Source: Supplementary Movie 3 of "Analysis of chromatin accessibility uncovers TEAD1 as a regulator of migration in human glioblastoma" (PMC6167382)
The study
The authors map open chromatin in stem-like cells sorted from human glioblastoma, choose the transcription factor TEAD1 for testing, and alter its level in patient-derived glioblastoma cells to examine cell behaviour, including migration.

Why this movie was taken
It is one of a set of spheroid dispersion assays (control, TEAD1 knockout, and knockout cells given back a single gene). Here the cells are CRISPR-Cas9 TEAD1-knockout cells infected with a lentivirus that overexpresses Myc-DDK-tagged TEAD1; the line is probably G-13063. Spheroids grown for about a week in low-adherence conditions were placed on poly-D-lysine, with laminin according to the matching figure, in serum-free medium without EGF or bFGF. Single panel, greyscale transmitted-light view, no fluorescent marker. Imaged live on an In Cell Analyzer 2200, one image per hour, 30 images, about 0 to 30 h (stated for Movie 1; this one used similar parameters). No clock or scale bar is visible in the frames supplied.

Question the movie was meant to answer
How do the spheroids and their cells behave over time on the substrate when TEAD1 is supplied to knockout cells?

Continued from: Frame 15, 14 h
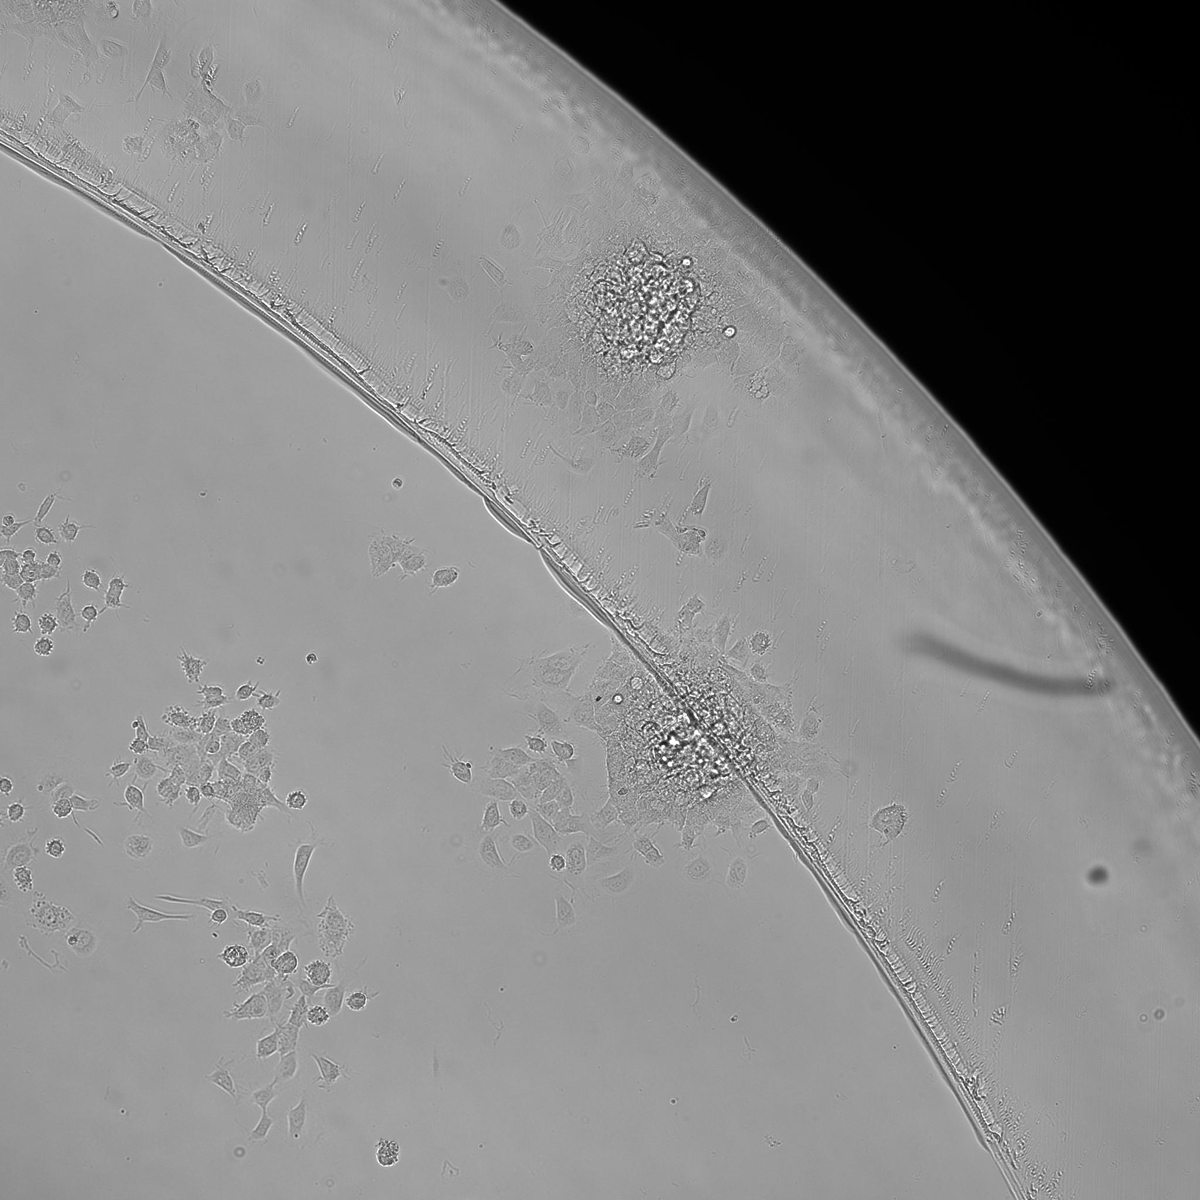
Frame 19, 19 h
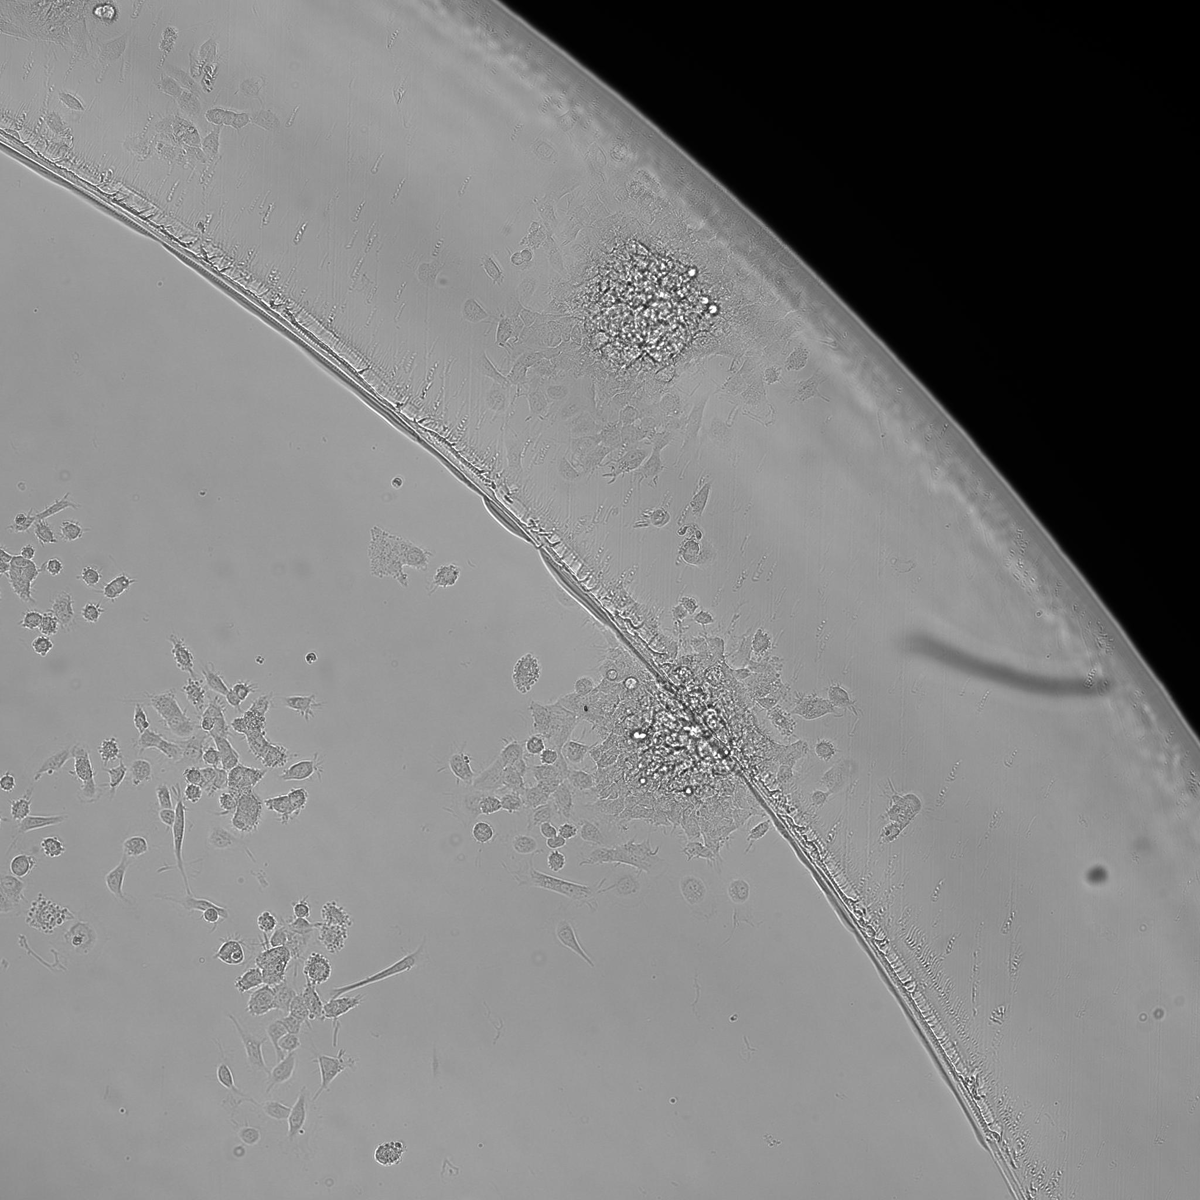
The skirt around the ridge-straddling spheroid is turning from a cohesive sheet into individual migrants. The continuous inner margin that showed surviving cohesion at 14 h is now scalloped into distinguishable cells, with a few spindles at the far edge, so traction and contact turnover are probably overcoming neighbour adhesion. Its thick core persists, however, and many skirt cells remain rounded.

Just beyond the ridge, a spindle at the skirt's edge is replaced by 18 h by two equal, smooth, touching round cells, which no longer form a rounded pair at 19 h. This is probably a division, so migrants can still cycle without EGF or bFGF, although hourly imaging caught no single rounded cell before it.

The outer spheroid's skirt spreads further toward the well wall, where distinct flattened cells can be picked out from around 17-18 h and some have since separated. Its core width has barely changed, so release from the base still exceeds visible core shrinkage.

The upper small cluster has reopened into gapped, elongated cells, so its earlier rounding was temporary. At the lower cluster, one spindle has lengthened steadily since about 17 h, consistent with sustained polarity, yet a flat patch nearby stays together. The isolated cell beyond the ridge now appears two-part, but its lobes are unequal and the smaller holds a dark inclusion, so division is not the only explanation.

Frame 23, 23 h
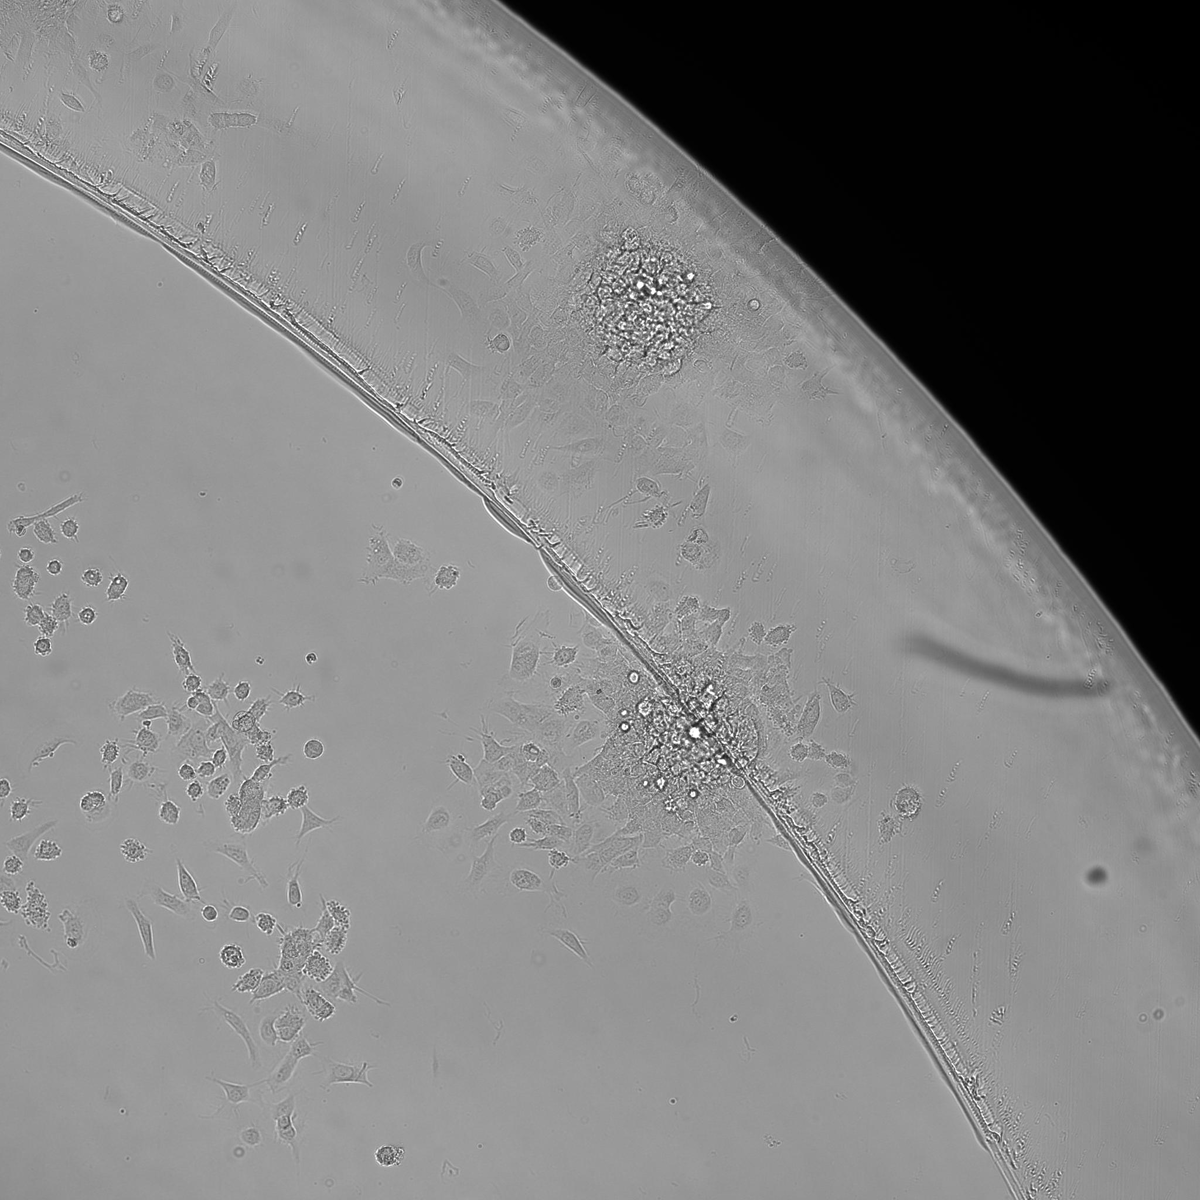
Cell-cell contacts around the ridge-straddling spheroid keep giving way to individual traction. Gaps open through its inner skirt, and the outermost cells stand farther out. Beyond the ridge, two cells linked by long processes stay joined until 22 h and are apart by 23 h, as if tension built before the contact or a rear attachment released. The core has not clearly shrunk, and the brighter round bodies in it may be dying or poorly attached cells.

The outer spheroid also sheds one round body from its rim by 22 h. It has no visible protrusions, so this looks like passive detachment rather than crawling, while the skirt below loosens into separate flattened and elongated cells.

Polarity proves less durable than I suggested at 19 h: the lower cluster's long spindle had lost its extended form within an hour, probably by retraction, while new spindles formed nearby. At the upper cluster another polarised cell has, within the last hour, become a smooth sphere without spikes. That fits mitotic rounding better than the spiky retraction seen elsewhere, though no split is visible yet. An isolated flat patch inside the ridge has resolved into two distinguishable cells. The two-part cell beyond the ridge is now two unequal neighbours, so simple separation remains as likely as division.

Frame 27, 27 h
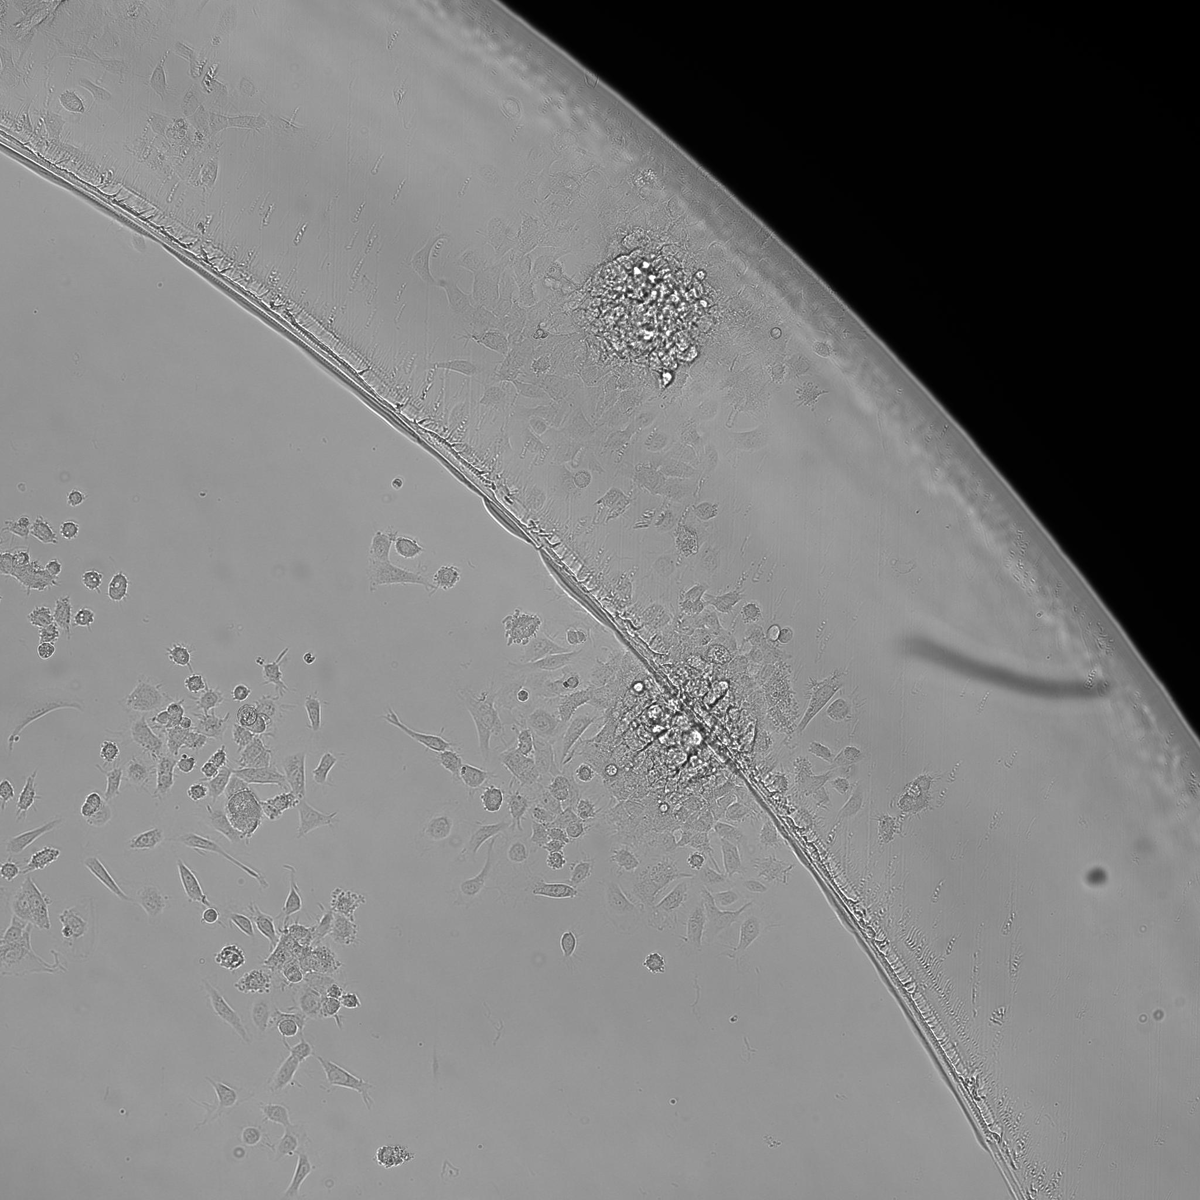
Proliferation now visibly joins migration. The upper cluster's smooth round cell of 23 h has become two touching cells by 24 h, and these draw apart and respread by 26-27 h. Rounding, splitting and respreading in this order make it a convincing division, achieved without EGF or bFGF, after which both daughters regain adhesion and shape.

The ridge-straddling spheroid's skirt keeps moving outward, but cells do not all leave singly. On the inner side, where spheroid and small-cluster cells have mixed, a short file of touching cells has pulled outward by 27 h behind a slender spindle. The lead cell probably supplies traction while residual adhesion keeps the followers in contact. Below, several flattened cells point away from the core, and a spiky round cell lies beyond them. The core looks looser and more broken up.

The outer spheroid still keeps its core width. Bright bodies gather at its lower rim from 24 h and bulge out by 26-27 h, perhaps extruded dying or poorly attached cells. The round body shed earlier barely moved until 26 h, then shifted about three of its own diameters within an hour without spreading, as a loosely held body might.

Small clusters still remodel both ways: a long spindle forms above the lower cluster by 26 h, while some upper-cluster cells have drawn together.

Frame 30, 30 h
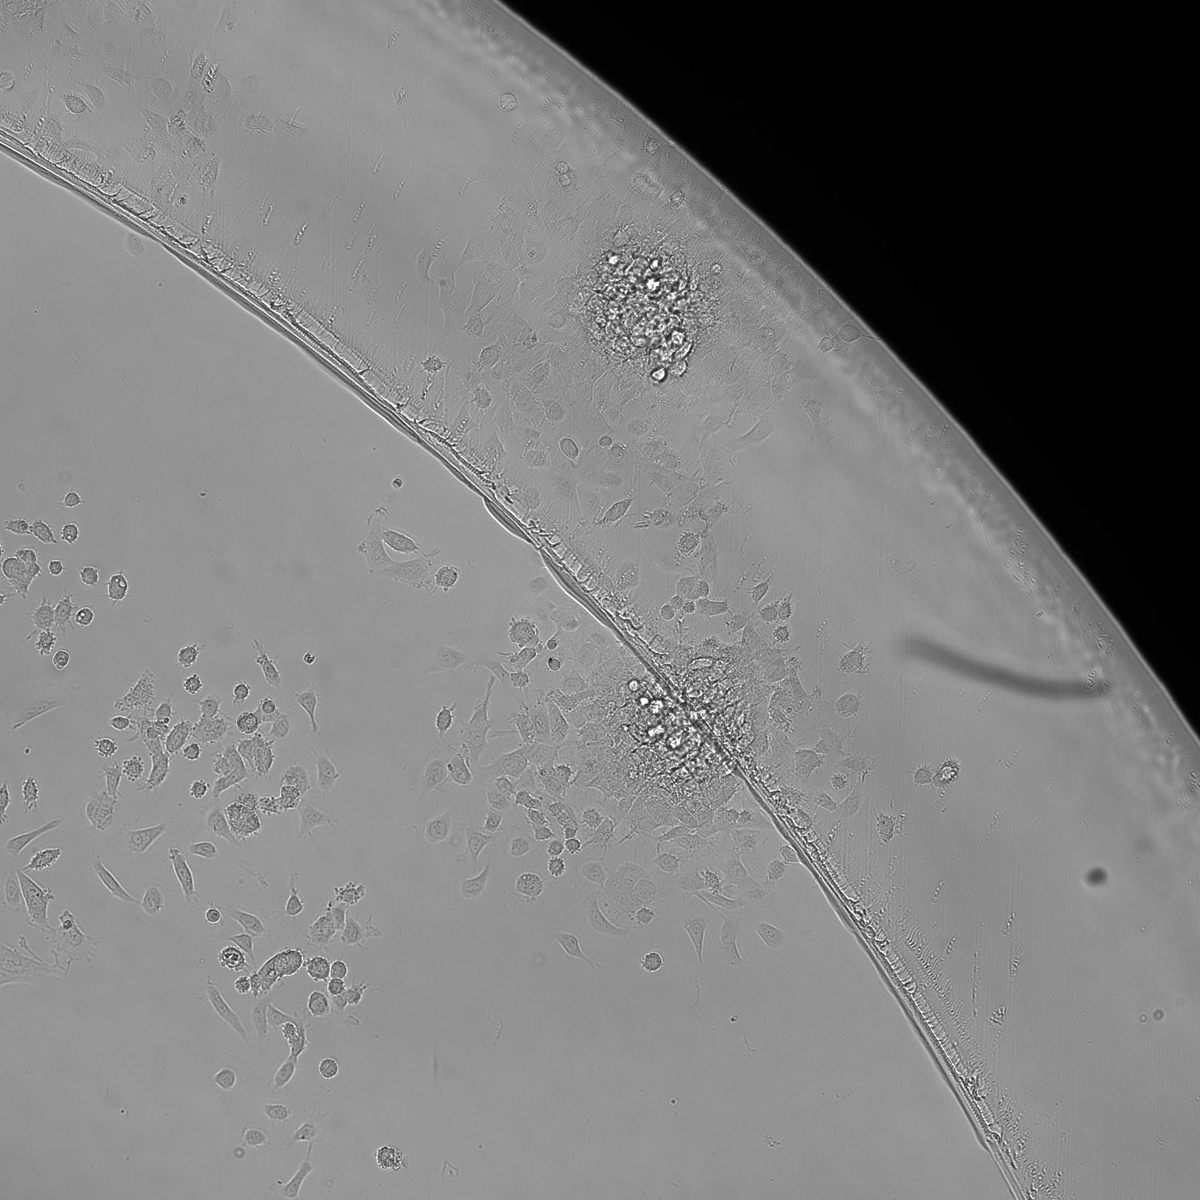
Dispersion ends incomplete: both spheroids are surrounded by wide fields of migrants, yet both retain thick, loosened cores. Division continues among the spread cells. Beside the ridge-straddling spheroid, a bright two-lobed cell of 27 h becomes two similar neighbouring cells by 28 h that stay close, and below the outer spheroid two smooth touching round cells stand among flat ones at 30 h, probably another pair of daughters. Proliferation therefore adds some cells even without EGF or bFGF, although early spreading preceded every division I could identify.

The outward file noted at 27 h has broken up and its slender leader has lost that form, so coordinated strands look as short-lived as single-cell polarity. The lower cluster contracts between 29 and 30 h, flat cells giving way to rounded or clumped ones, probably as contractility and re-formed contacts outweigh spreading.

The outer spheroid's migrants reach the well wall, where a rounded cell now holds on by one long, thin process. The shed round body remains visible at 29 h, farther from the core, but is only a faint outline at 30 h. It may have left the focal plane or begun to flatten.

TEAD1-restored cells can disperse; only comparison with the knockout shows whether TEAD1 causes it.

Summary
Dispersion here is a contest between cell-cell cohesion and traction on the coating, probably integrin-based and driven by actin and myosin. At 0 h the TEAD1-restored knockout cells were in compact aggregates. Small clusters flattened by 1 h. By 3 h basal cells of both large spheroids had spread into skirts, with thick cores above them. The ridge-straddling spheroid's core lost about a quarter of its area by 12 h as its skirt widened, suggesting that upper cells settled and moved outward; it then stopped shrinking. The outer spheroid also released migrants, but its core narrowed only slightly. Inside the ridge, the skirt met a neighbouring small cluster from about 4 h, merged with it and had parted from much of it by 14 h, so migrants there have mixed origins.

Spindles appeared at 11-13 h, and by 19-23 h the ridge-straddling spheroid's skirt was breaking into separate cells. Spindles, short files and contacts were often short-lived, so spreading was uneven and partly reversible. By 30 h broad fields of migrants surrounded both spheroids, but loosened cores persisted. Cells also divided: one rounded at 23 h, split by 24 h and respread, and similar pairs appeared at 18, 27-28 and 30 h. Proliferation contributes some cells, but early outgrowth was too fast to depend on it.

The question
With TEAD1 supplied, the spheroids attach within hours and their cells migrate out, first as skirts and loosened clusters, then increasingly as individuals, leaving incomplete dispersal at 30 h. For this behaviour the movie gives a clear answer: 0 h shows compact aggregates, 3 h attachment and skirts, 12-14 h a thinned core and spindles, and 23-30 h wide fields of separate cells.

It answers the causal question only with its companion movies. In the control movie the large spheroid loses most of its thick core between 6 and 10 h and becomes a broad, flat field of cells. In the knockout movie the main spheroid also attaches and forms a skirt with long processes, but few cells get away, and its thick core is as large at 30 h as at the start. The restored cells lie between: they free themselves as the knockout cells rarely do, yet keep cores the control loses. This fits the partial rescue stated in the movie legend and suggests that TEAD1 matters less for first attachment than for release and sustained migration. Each comparison rests on one or two large spheroids of different sizes, and no movie shows TEAD1 level in a cell. In other human cells, loss of the TEAD coactivator YAP lowers integrin and focal-adhesion gene expression and impairs spreading and migration (PMC5440673), a plausible route here but not one this movie tests.

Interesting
Cell shape seems to differ across the ridge. Inside it, many migrants are rounded and spiky at 14-30 h; outside, more look flat and faint. Uneven coating could alter adhesion, but focus differs and many inner cells came from the small cluster, so confidence is low. Laminin staining and adhesion imaging on uniform and patterned coatings would test this.

Individual cells switch between spread or elongated and rounded forms. A lone cell rounded by 6 h and partly respread by 10 h, and a long spindle seen at 19 h was soon lost. Some rounding is mitotic: smooth spheres that split, unlike the spiky round cells that persist. The cause of the non-mitotic switching is unknown. It could reflect fluctuating contractility or TEAD1 activity. Faster imaging with actin, myosin and TEAD reporters, plus ROCK inhibition, could separate these.

Bright round bodies bulge from the ridge-straddling core from about 5 h and from both cores by 10-12 h, and persist to 30 h. They may be dying, extruded or weakly attached cells; confidence in their appearance is high, in their identity low. Live caspase and membrane-integrity dyes, with confocal stacks, would identify them and show whether the outer core loses height.

